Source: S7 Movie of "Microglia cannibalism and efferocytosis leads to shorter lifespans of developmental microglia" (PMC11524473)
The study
The authors film microglia, the resident phagocytes of the brain, in living, anaesthetised zebrafish larvae and follow individual cells over time to learn about their lifespan and fate during brain development.

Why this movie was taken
It is one of three similar movies (S6 to S8) of untreated animals, used to check whether long time-lapse imaging itself affects the cells. The larva is Tg(pu1:Gal4-UAS:GFP), starting at 4 days post fertilization. GFP, shown in grey, fills the cytoplasm of pu1-expressing cells; these are microglia in the brain, but the line can also label other macrophages. GFP-negative inclusions inside microglia are called vacuoles by the authors. Single panel, spinning disk confocal, animal mounted dorsally, one image every 5 min for 24 h; the clock reads hours:minutes. Scale, and whether frames are projections or single planes, are not stated. Any circles or squares drawn on the frames are annotations added by the authors.

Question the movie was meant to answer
How do the GFP-labelled cells behave during 24 h of repeated imaging, and does their behaviour change as imaging goes on?

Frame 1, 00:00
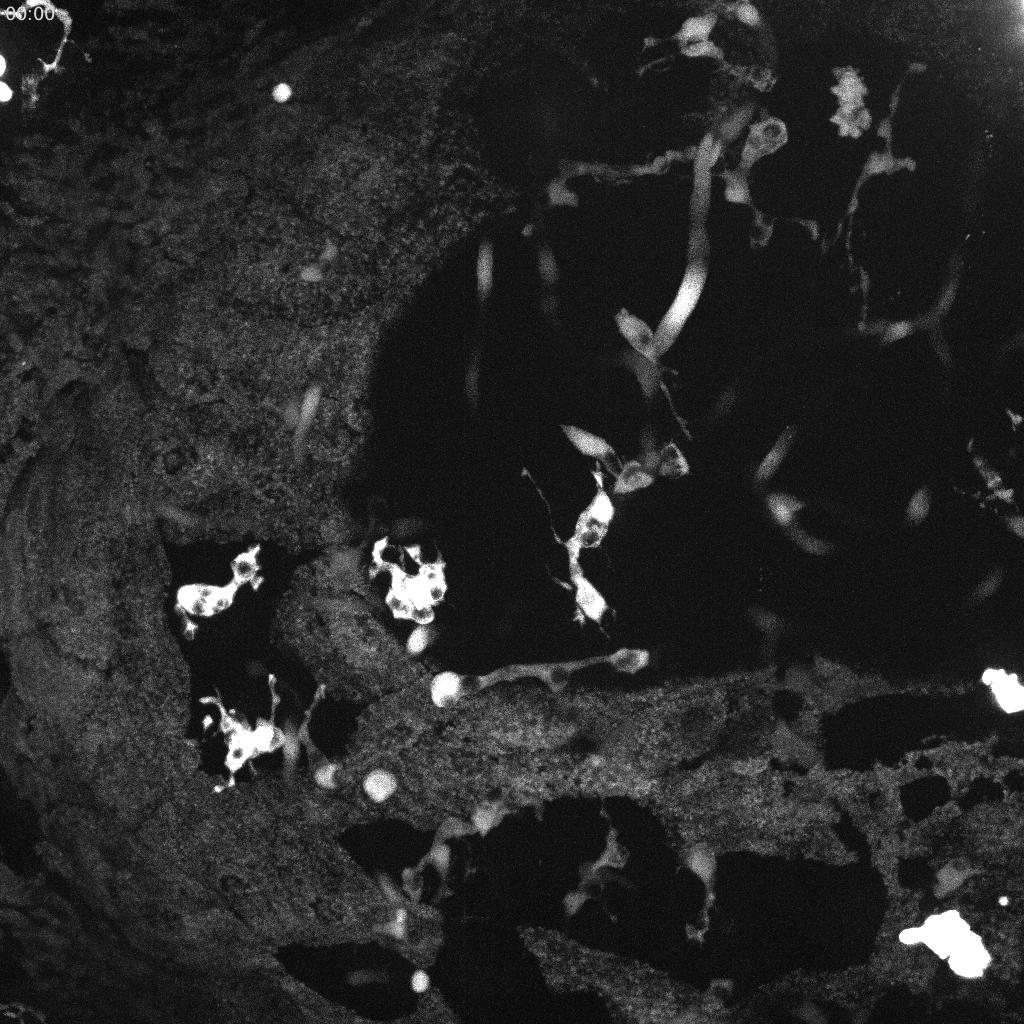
Microglia are the resident phagocytes of the larval brain. They come from yolk-sac-type macrophages that colonise it during the first days of life, probably drawn largely by dying neurons. They extend processes, engulf apoptotic neurons and debris, and digest them in phagosomes and lysosomes. GFP fills the cytoplasm of pu1-expressing cells, so ingested material shows as dark vacuoles. This untreated larva tests whether 24 h of repeated illumination alters these cells, for example by making them round up, retract, swell with vacuoles or fragment.

At the start, the brightest branched cells look like active microglia. One has two lobes joined by a neck, with vacuoles in both; a neighbour is crowded with inclusions and sends out short, curved arms, perhaps closing around targets. A third extends several branches. More centrally, a cell with two swellings, or a closely apposed pair, carries vacuoles and a long, thin process, and beside its tip lie a dimmer spindle-shaped cell and vacuole-bearing neighbours. This mix of amoeboid and branched forms fits young phagocytic microglia, although one frame cannot show whether they are engulfing anything.

Not every GFP-positive object is clearly microglial: dimmer tubes are probably vessels or cells along them, while smooth, round bodies could be other macrophages or already rounded cells. They provide a baseline, since any rounding here precedes the filming.

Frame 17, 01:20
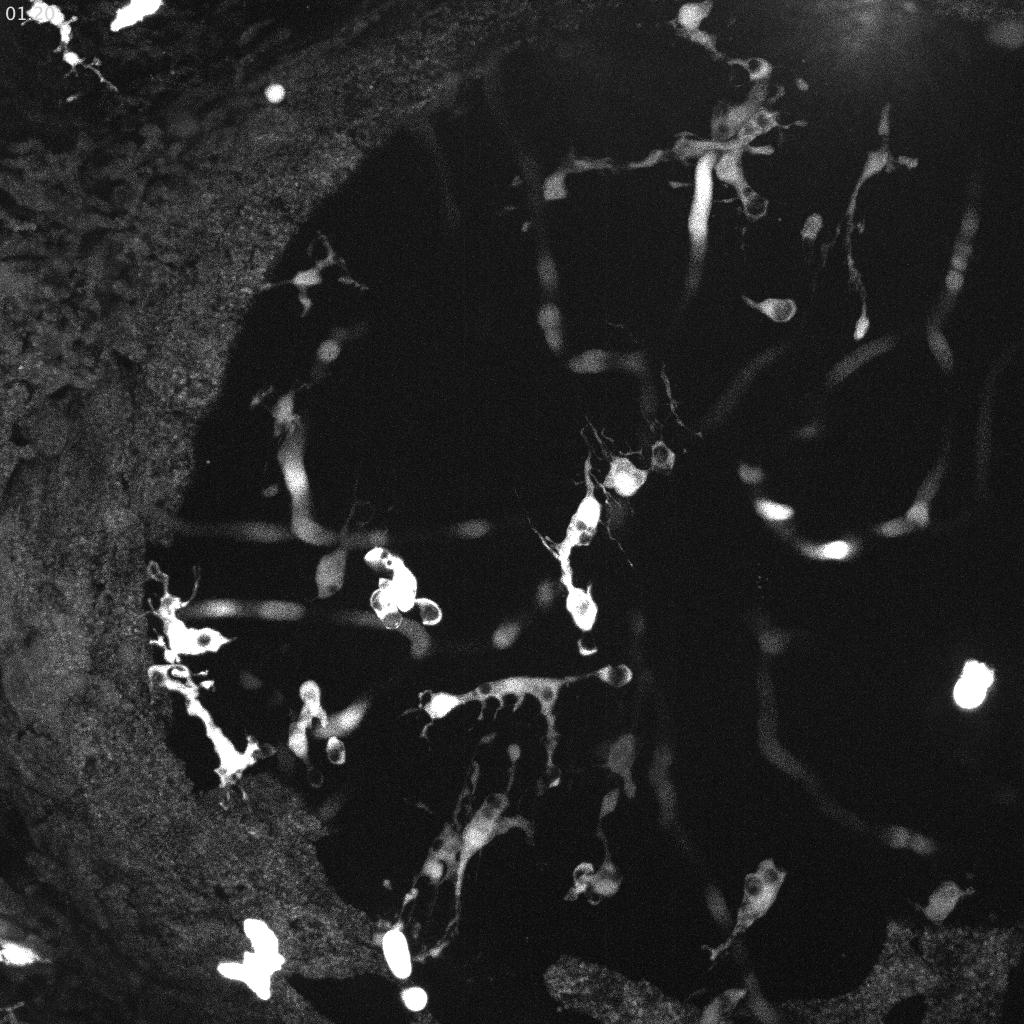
Over these 80 minutes the microglia stay motile and keep reshaping, as surveying, phagocytic cells do. The two-lobed cell quickly gathers into one body, then sends out curled arms. Its branched neighbour first probes away from it with a long process, then stretches back until their arms nearly meet; contact is possible, fusion is not shown. The inclusion-crowded cell loses its short branches late and carries thin-rimmed, dark-centred bulbs at its edge, probably phagocytic cups or phagosomes around engulfed cells. The bar-shaped cell grows a fringe of short processes and one long branch, probably by local actin assembly. The central two-swelling cell barely moves. Beside its tip, the spindle-shaped cell draws in against a dimmer neighbour, leaving one rounded, bright-cored body with fine processes; merging, engulfment and overlap look alike here.

Smooth, bright bodies come and go along the tubes between 5-min frames, so some of the round bodies I considered possible rounded macrophages are probably circulating blood cells. The dim tissue's retreat suggests a focus or position shift, so newly visible cells need not be arrivals. No general rounding or fragmentation has appeared.

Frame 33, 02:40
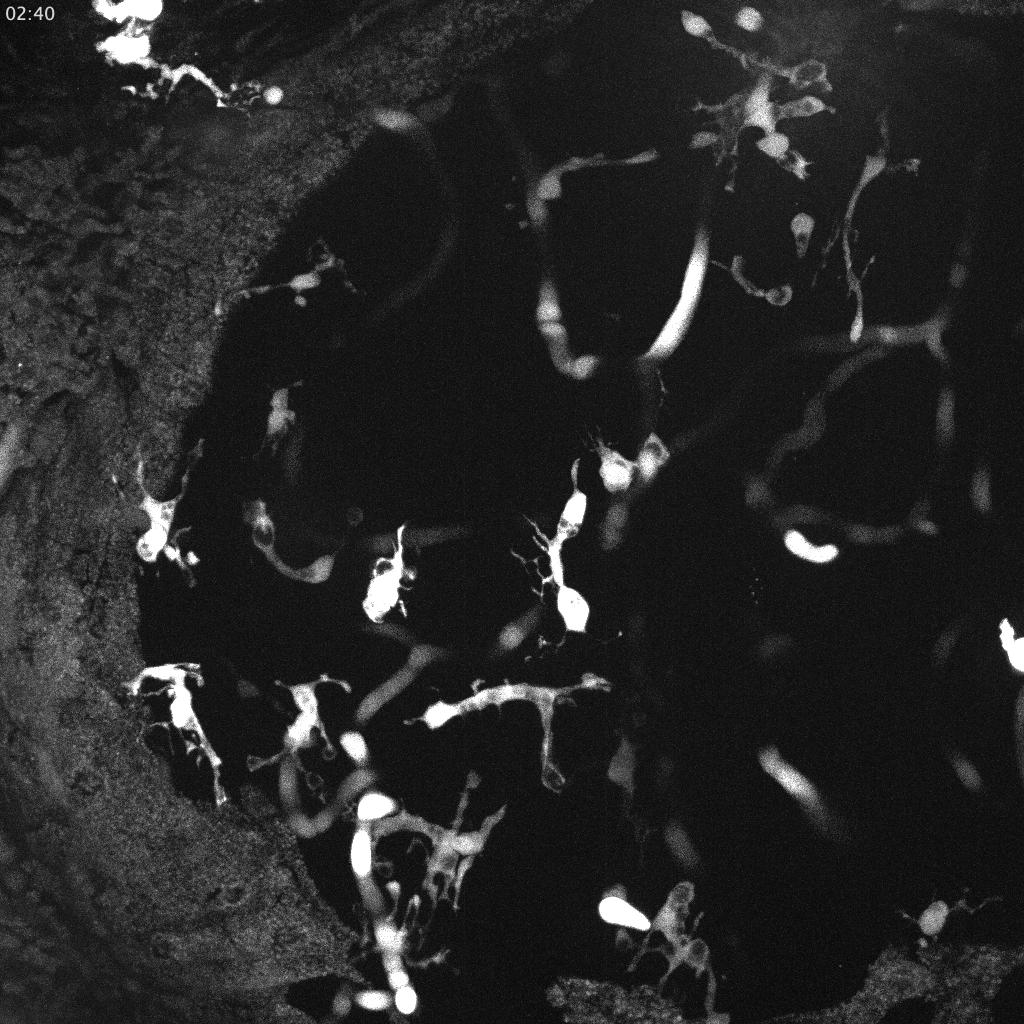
The microglia keep sampling and handling targets, each at its own pace. The inclusion-crowded cell holds its dark-centred bulbs for most of the interval, then collapses or folds them in late, leaving a compact body with a thin spike. This fits phagosomes being drawn in and shrinking as cargo is digested, though release or rotation could look similar. The bar-shaped cell resorbs its fringe but keeps its long branch, now tipped by a dark-centred bulb, probably a phagocytic cup. A dimmer neighbour reaches out with ring-ended arms, then stretches into a curved body.

The two cells beside the brain edge touch or overlap, then separate, arguing against lasting fusion. A very bright cell overlaps them briefly, perhaps a surface macrophage or neutrophil, so the upper cell's identity afterward is uncertain.

The two-swelling cell keeps its linked bodies while growing side branches. Beside its tip, the rounded body and a vacuole-bearing cell are joined only by a thin bridge, so they are probably two touching cells. Bright bodies lined up along tubes strengthen the blood-cell reading. Microglia show no progressive rounding or fragmentation so far.

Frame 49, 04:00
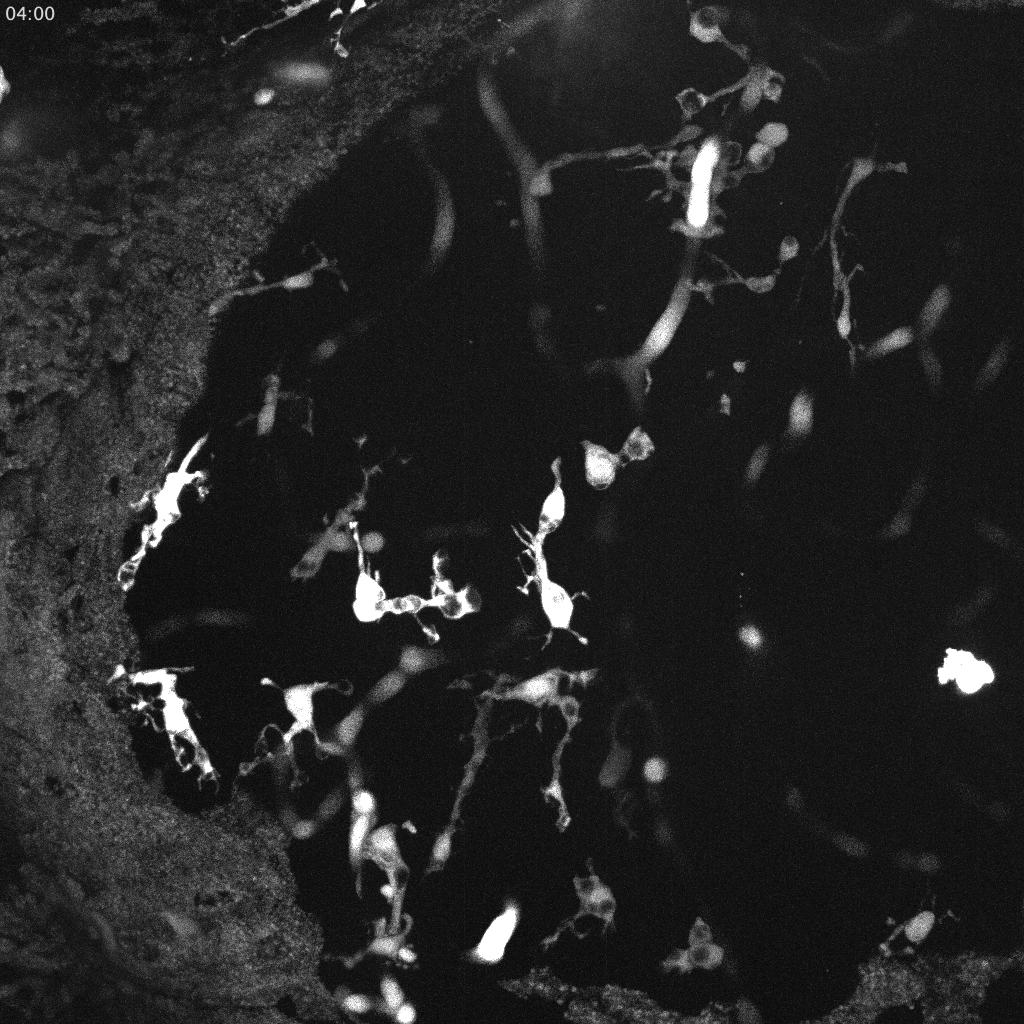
The microglia move into a stretching phase, pulling out new arms and shifting their cytoplasm along them. The inclusion-crowded cell reverses its late compaction: it sprouts cup-tipped arms over about an hour, then quickly draws out into a body joined to a beaded arm with dark vacuoles. The earlier collapse was therefore temporary, and cargo is probably being carried or newly captured along this arm.

The bar-shaped cell withdraws its far end and gathers near its branch point, while its side branch thins and loses its bulb. A long neighbour separates from the branched network beside the vessel and reaches up toward it; these were probably two touching cells, since I see no rounding or furrow to suggest division.

The upper brain-edge cell contracts into a ball at 02:55, then elongates along the border by 03:20, so rounding is reversible here. The two-swelling cell barely moves, but the rounded body beside its tip sheds most of its fine processes and stays smooth, still bridged to its vacuole-bearing neighbour. A lumpy, very bright cell entering from the side remains unidentified and could be a macrophage. Nothing suggests a general decline with imaging.

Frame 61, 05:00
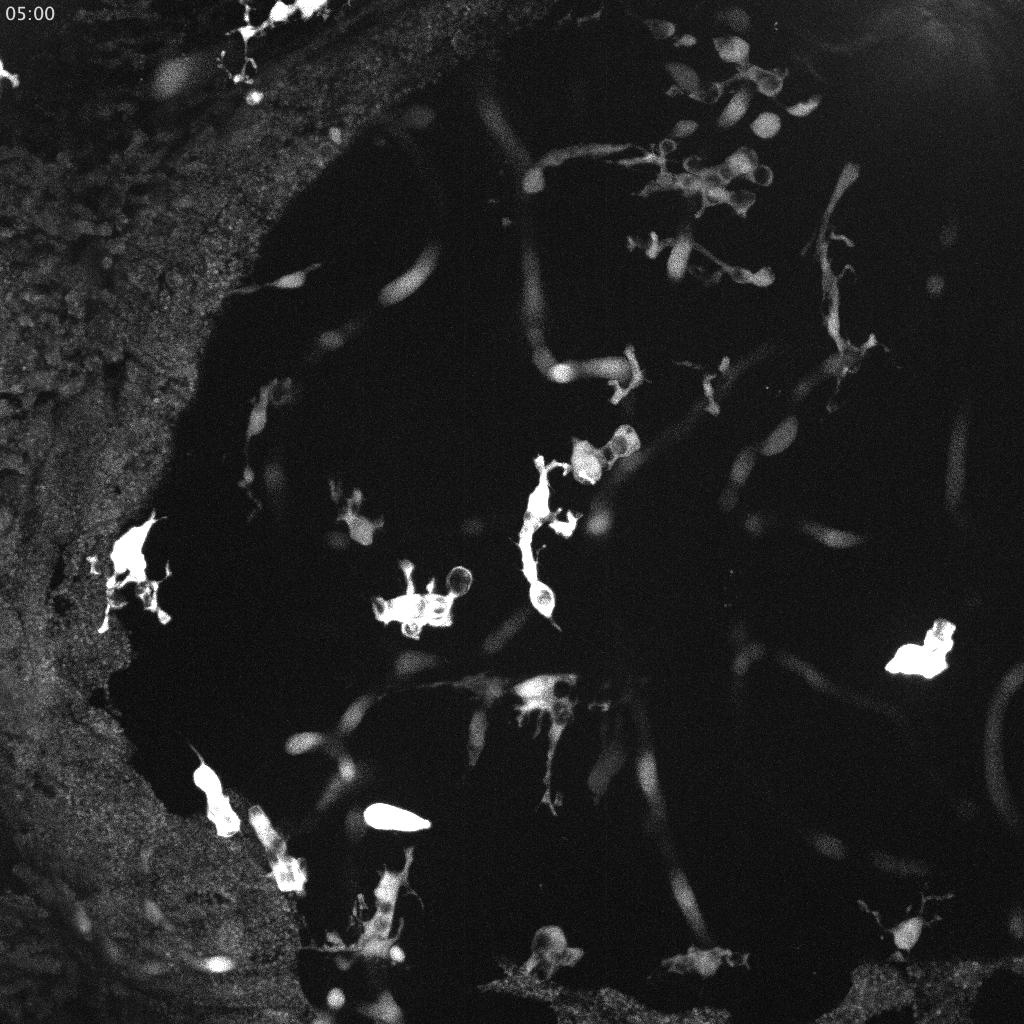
The two microglia at the lower brain edge switch from probing in place to crawling along the border. From 04:30 the more lateral cell sends a cup-tipped arm toward its neighbour; by 04:40 they touch or overlap, and by 05:00 both have separated as short, smooth bodies farther along the edge. Losing branches here therefore accompanies movement, probably actomyosin-driven, rather than decline.

The inclusion-crowded cell first lines its vacuoles up along a bar with fine processes, then gathers into a compact body bearing thin-rimmed, dark-centred bulbs. One enlarges on a stalk, fitting a phagocytic cup or phagosome; whether its target is newly caught is unclear.

The central two-swelling cell shifts cytoplasm into its upper half and reaches the smooth, rounded body with a thin arm. That body stays put, still bridged to its vacuole-bearing neighbour. The upper edge cell stays stretched until 04:50, then contracts and branches. The very bright lumpy cell changes outline while shifting position, supporting a motile leukocyte. I see no fragmentation or shared, lasting rounding.

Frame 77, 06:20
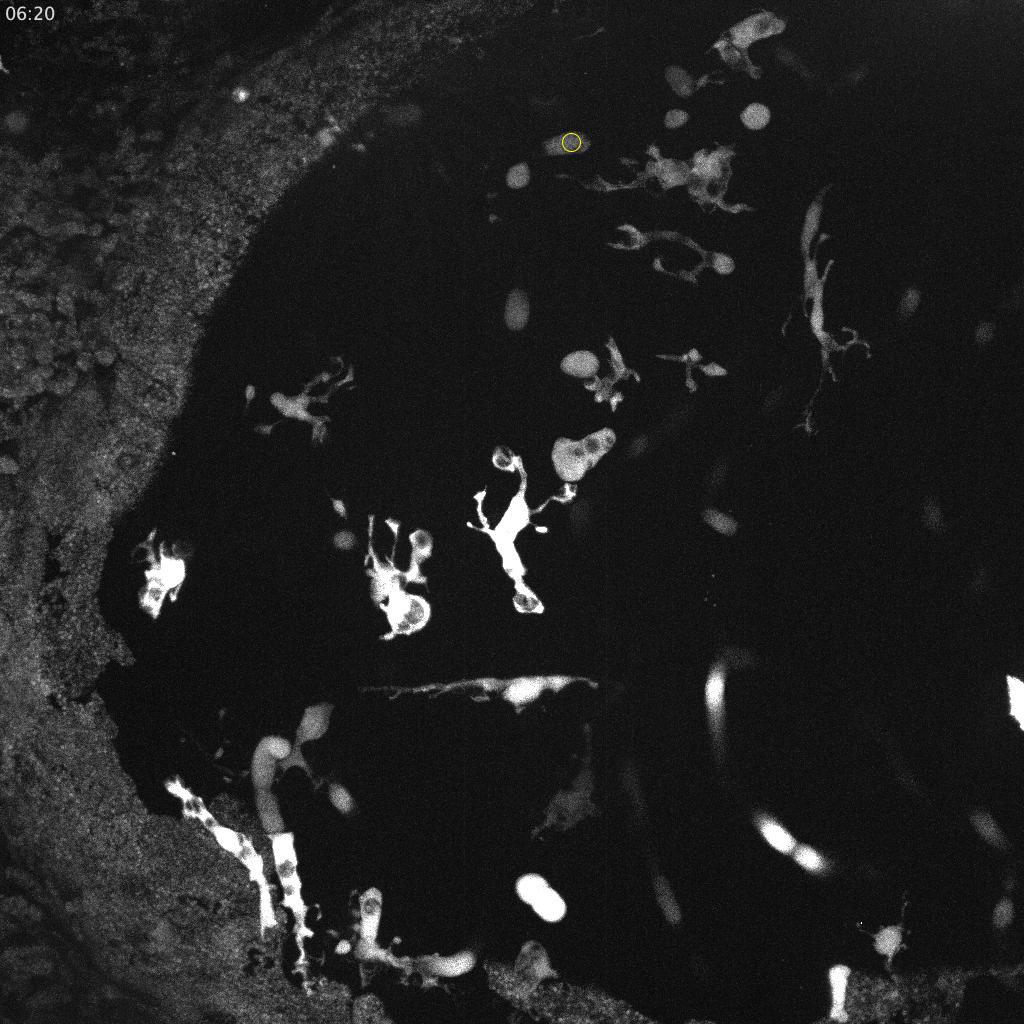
The microglia keep reaching out and repositioning after six hours of imaging. The two brain-edge cells, short and smooth at 05:00, regrow branches, then stretch along the border until they lie side by side with vacuoles strung in rows, so their cargo travels with them as they elongate. The inclusion-crowded cell stays compact until about 06:05, then sends out cup-tipped arms beside one large dark-centred compartment, probably a phagosome. Its two-swelling neighbour also extends cup-tipped arms, while the bar-shaped cell withdraws its side branch and becomes a long spindle.

At the centre, the rounded body and its vacuole-bearing neighbour press together until the gap between them fills and they share one outline; the images do not separate tight contact from one lobed cell.

A dim, vacuole-bearing cell near the inclusion-crowded one is whole at 06:15, but only small rounded pieces are in view at 06:20 while its neighbour stays sharp; breakup or rapid sinking out of the plane could explain this. From 05:55 the authors circle a dim body that has shortened into an oval. In their sibling movies (S6, S8) a circle marks the ten time points before a death, so they count this body as a cell about to die. It lies along the former tube's course with other bodies that stay put from 05:15, so its cell type is less certain.

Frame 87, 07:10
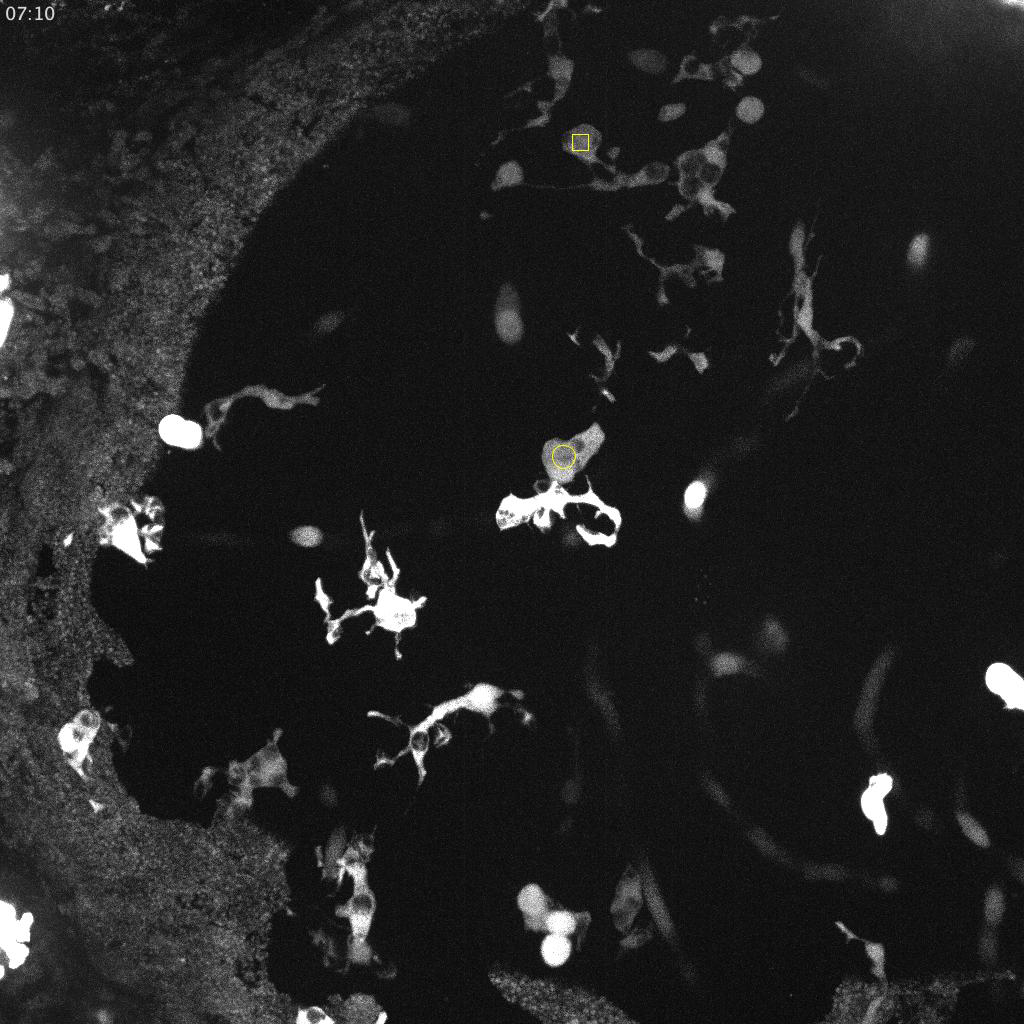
The microglia are converging on neighbours rather than winding down. The two-swelling cell contracts against the central rounded body by 06:30, then spreads beneath it, with a vacuole-filled lobe and an arm that curls almost into a ring from 06:55. It may be testing or starting to engulf something, but the rounded body keeps its outline, so uptake is not shown. The authors circle that body from 06:50, which by their key for similar movies flags a cell about to die; the microglia is therefore already in contact before the scored death.

Farther out, the body circled earlier stays put and rounds up, and its mark becomes a square at 06:45, the authors' sign that it has died. It stays in one smooth piece afterward. The branched microglia sends a long process toward it and another round body, while a slender cell enters nearby, which fits phagocytes attracted by dying-cell signals.

The inclusion-crowded cell loses its large compartment and branches finely; the bar-shaped cell grows a fringe, then turns and forms ringed arms. The brain-edge pair separates. Very bright, lumpy cells cross large distances within minutes, like migrating leukocytes; whether imaging recruits them is unknown.

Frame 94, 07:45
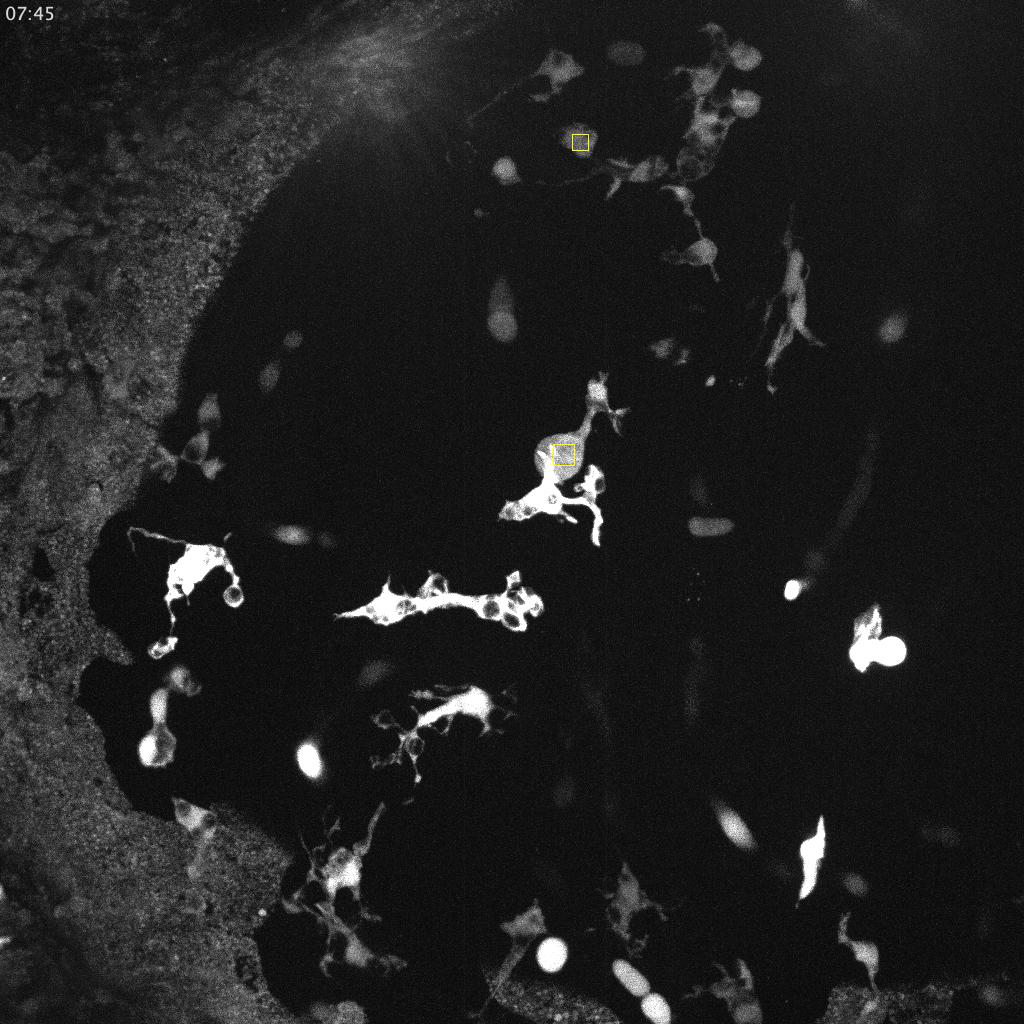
The microglia keep switching between searching with arms and relocating their bodies, and one does so quickly. The inclusion-crowded cell holds a branched shape until 07:35, sends an arm with a cup-like tip toward the central group at 07:40, then draws into a bar by 07:45, with thin-rimmed vacuoles gathered at its leading end. Actomyosin probably pulls cytoplasm and cargo along that arm. The upper edge cell leaves the border and carries a ring on a stalk from about 07:30, fitting a phagocytic cup or phagosome.

The central body takes a different course: it becomes a smooth ball, and at 07:40 its circle turns into a square, so the authors score its death here. From 07:30 the tapering, vacuole-bearing half narrows to a stalk whose far end swells into a small branched cell. This half was therefore probably a second microglia pulling away, although one cell rounding up and losing its vacuoles is not excluded. The ball stays in one piece, and the two-swelling neighbour lays an arm across it without visible engulfment. In other work, microglial deaths at this stage are mostly necroptotic, a lytic form [PMC11527359]; nothing here reports the pathway. Most other microglia remain active, arguing against general damage.

